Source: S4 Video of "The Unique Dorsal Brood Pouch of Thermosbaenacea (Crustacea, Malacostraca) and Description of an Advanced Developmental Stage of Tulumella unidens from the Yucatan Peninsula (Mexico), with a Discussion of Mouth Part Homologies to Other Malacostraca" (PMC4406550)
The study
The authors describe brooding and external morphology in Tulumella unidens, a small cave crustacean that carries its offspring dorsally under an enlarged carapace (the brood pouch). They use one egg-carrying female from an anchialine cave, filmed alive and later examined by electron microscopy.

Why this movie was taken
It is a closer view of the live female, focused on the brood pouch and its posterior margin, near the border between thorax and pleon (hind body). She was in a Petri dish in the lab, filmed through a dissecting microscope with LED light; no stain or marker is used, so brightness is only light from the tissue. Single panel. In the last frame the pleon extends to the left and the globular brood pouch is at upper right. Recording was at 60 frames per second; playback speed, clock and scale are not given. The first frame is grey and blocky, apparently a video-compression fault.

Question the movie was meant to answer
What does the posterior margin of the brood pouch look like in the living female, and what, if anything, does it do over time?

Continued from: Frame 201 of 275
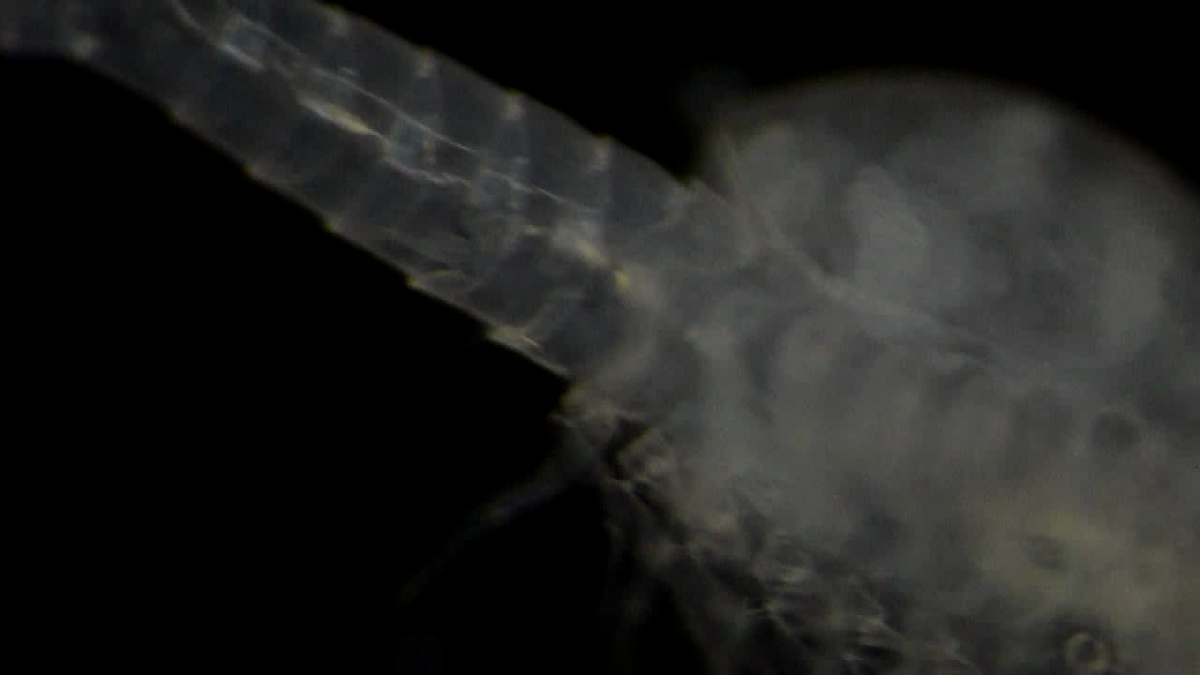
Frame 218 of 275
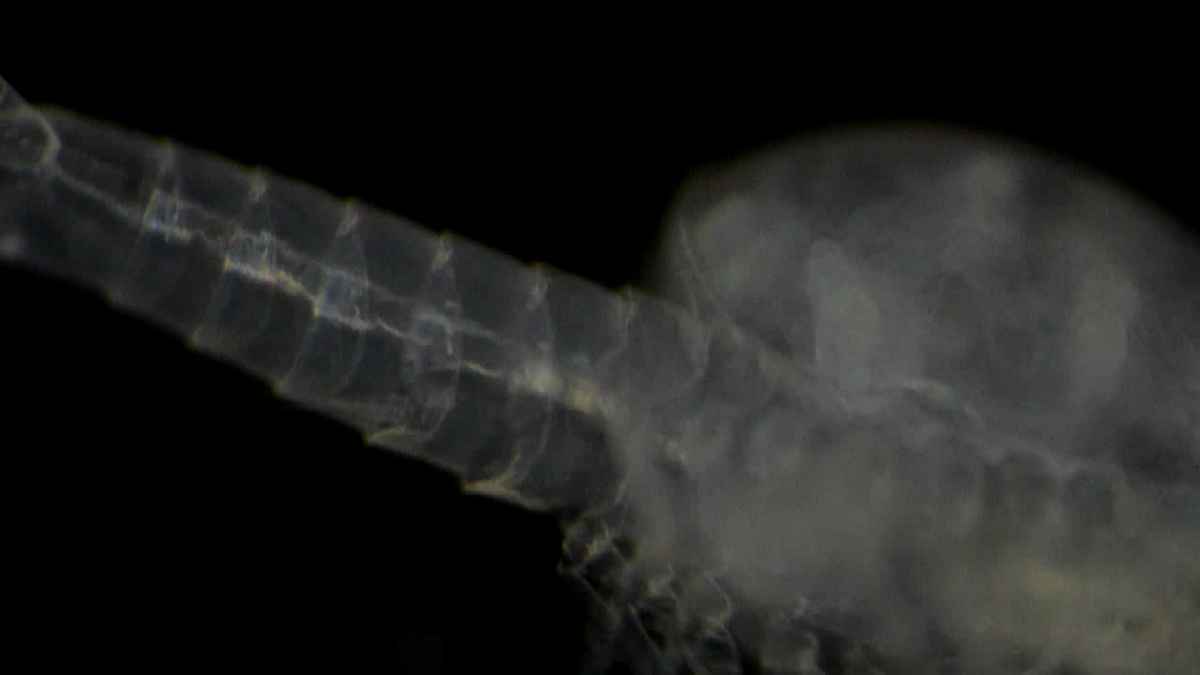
The female swings her pleon ventrally again, with most of the tilt coming early to mid-interval, then lets it return a little at the end as her whole body slips tailward. Thorax and pouch turn the same way but less than the pleon, which fits body rotation plus trunk flexion, probably followed by flexor relaxation or extensor pull. Her hindmost visible leg trails, drops from view, then a blurred limb trails from the same region again before vanishing; these may be two quick strokes, but focus leaves no measurable rhythm.

The pouch stays domed throughout. Its margin sharpens into fine lines meeting near the thorax–pleon joint and a wavier edge along her back, probably from rotation and focus, as no gap opens. A pale body takes on a finger-like outline but keeps its place among the brood.

In the pleon, bright patches repeat with the segments, so the cord I called gut at frame 96 probably also includes muscle or joint cuticle.

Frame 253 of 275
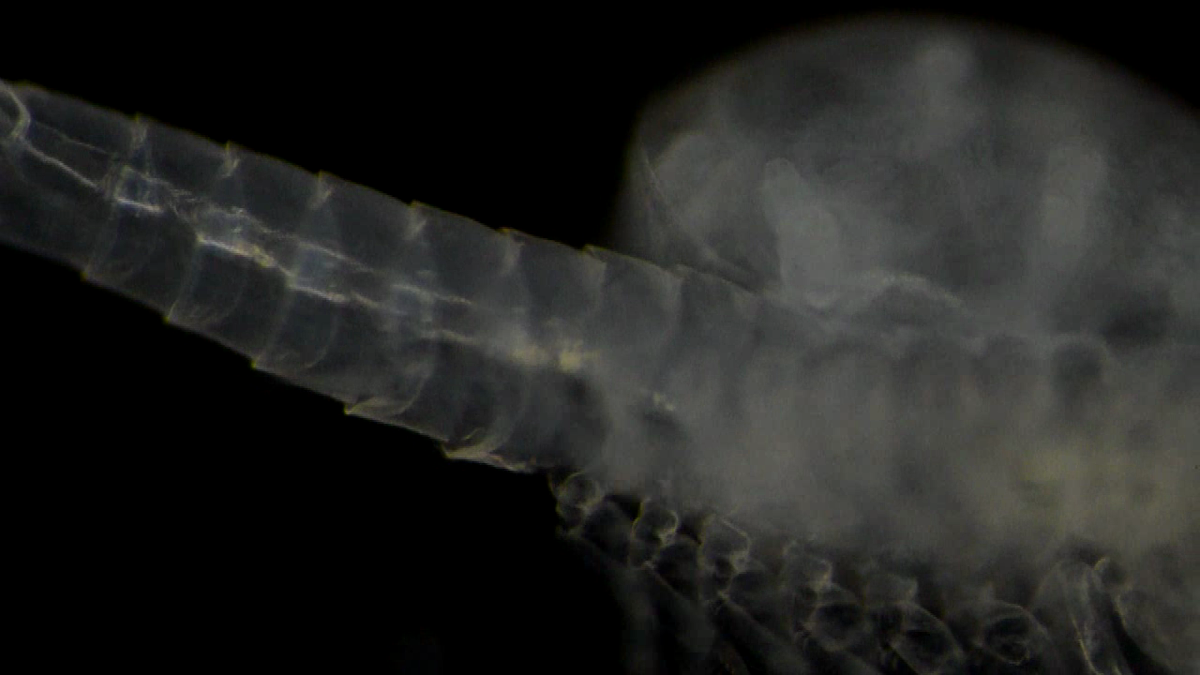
The female first lets her pleon ease back dorsally a few degrees, then her whole body shifts abruptly dorsalward, by nearly the depth of her pleon, before she almost stops. She may have pushed herself up with her legs, though a nudge to the dish would look similar. During the shift thorax and pouch turn as a unit by about 10°, while her pleon ends with almost its starting tilt, so their dorsal angle closes a little. That partly reverses the ventral swing of the last interval and fits extensor pull, although some roll would look similar.

Even at near rest the legs stay active. In the second half, a hind limb twice trails back toward the pleon and hangs roughly perpendicular again, probably two power strokes with recoveries. The pouch does not visibly move with them, which weakens any link between leg beat and pumping.

The dome keeps its proportions and the pale bodies their arrangement. Fine margin lines still slope from the pouch's rear to her back, without a visible gap. The wavy edge brightens into an arch beside the finger-like body before and during the shift, then softens without clearly changing position, so focus explains it better than a margin beat.

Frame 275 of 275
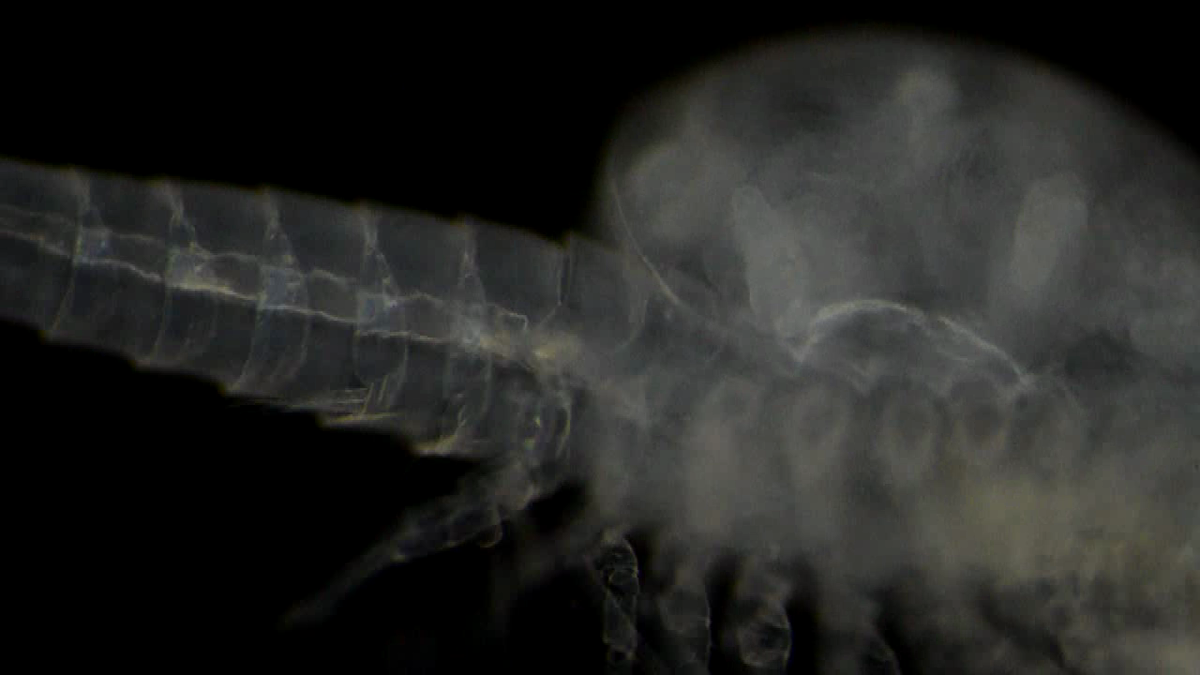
The female ends with a burst of trunk and leg movement: after near rest, broken only by small leg flicks, her pleon swings quickly ventrally by about 10° and then slows. Her thorax and pouch slip tailward and turn several degrees the opposite way, so the dorsal angle at the thorax–pleon joint opens. That counter-rotation points to a real bend, probably by the trunk flexors, rather than whole-body turning. Her bunched legs fan apart, and the hindmost limb sweeps toward the pleon, then eases slightly forward, probably a backstroke and early recovery. That backstroke should push her forward, so the tailward slip suggests flexion or bracing also drives the motion.

With the turn, the wavy edge sharpens, first into curled fragments and then into a continuous arch over her back that lasts through the final frames. A similar arch stood in the same place beside the finger-like body around frames 224–232, before this ventral swing, so it is probably a lasting edge or fold coming back into focus or profile rather than one the swing has raised. It gives no sign of pumping. The dome and pale bodies keep their arrangement, and no embryo leaves.

In the pleon, the cord resolves into two lines, probably gut walls, with segmental strands reaching the dorsal edges, probably muscles or their attachments.

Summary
The female broods under a carapace fold arching over her thorax, which makes a roof for the embryos separate from the trunk and legs that move her. In other thermosbaenaceans, maxilliped epipods are thought to ventilate the carapace chamber; no current can be seen here, and no epipod can be identified.

Frame 1 is unreadable. From frames 10–96 she flexes, rolls and swings her hindmost legs while the brood travels with the dome. From 96–131 her pleon swings ventrally by about 25°, more than the thorax, then by 166 it returns dorsally by about 10° as its angle with the pouch narrows. From about 187–215 it swings ventrally again, by about 40°, so trunk flexors probably contract. An abrupt dorsalward shift of the whole body and slight extension follow by 235, then a last quick bend at the thorax–pleon joint by 275. The legs make repeated quick strokes at uneven intervals, for example near frames 133, 141, 157 and 163.

The pouch stays swollen throughout, and pale bodies, probably embryos, keep their neighbours without clear movement of their own; their apparent spacing changes somewhat as she rolls. Real durations are uncertain because playback speed is unknown.

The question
The movie answers this partly. The posterior margin appears as a thin, continuous, probably cuticular edge that slopes from the rear of the dome to her back near the thorax–pleon joint (frames 131, 201, 275). Its peaked outline at 45–96 becomes rounded by 131, so viewing angle explains at least part of that shape.

No repeated opening, pumping or embryo release is seen, and the margin mostly follows her body. The bright arch over her back at 275 is probably not a margin movement: the same wavy edge shows beside the same pale body at 57–62, 96–104 and 224–232, coming and going with focus and tilt. Roll, focus and the short record mean that small or slow movements, or a narrow gap, cannot be excluded. The margin may still be the way out: in the study's video S3, labelled as a release, a blurred process projects from the rear of the pouch.

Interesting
1. The pouch keeps its dome while the pleon swings strongly (201, 275). Stiff cuticle or fluid pressure may protect the brood from trunk movement. I am fairly sure of the stable outline, not of the cause. Tracking the outline from a fixed side view, then gently indenting the pouch, would test this.

2. The wavy edge looks separate from the sloping rear margin. In video S3, a whole-body side view, a similar crinkled edge forms an almost closed loop within the pouch above the thorax, visible through most of the film. It could be a carapace or inner-wall fold, or a thin appendage such as a maxilliped epipod lying under the carapace. That it is a lasting structure I am fairly sure; its identity I cannot tell. Sections through the pouch would identify it, and suspended particles would show whether it moves water.

3. The finger-like bodies neither flex nor clearly change neighbours (96–275). Advanced stages are not always still, because the study's video S2 is described as showing them moving within the pouch. These may be younger, resting, or held by membranes or packing. I am moderately sure they are passive here, less sure they are embryos. Longer filming of broods at several stages, plus sections, would separate these.

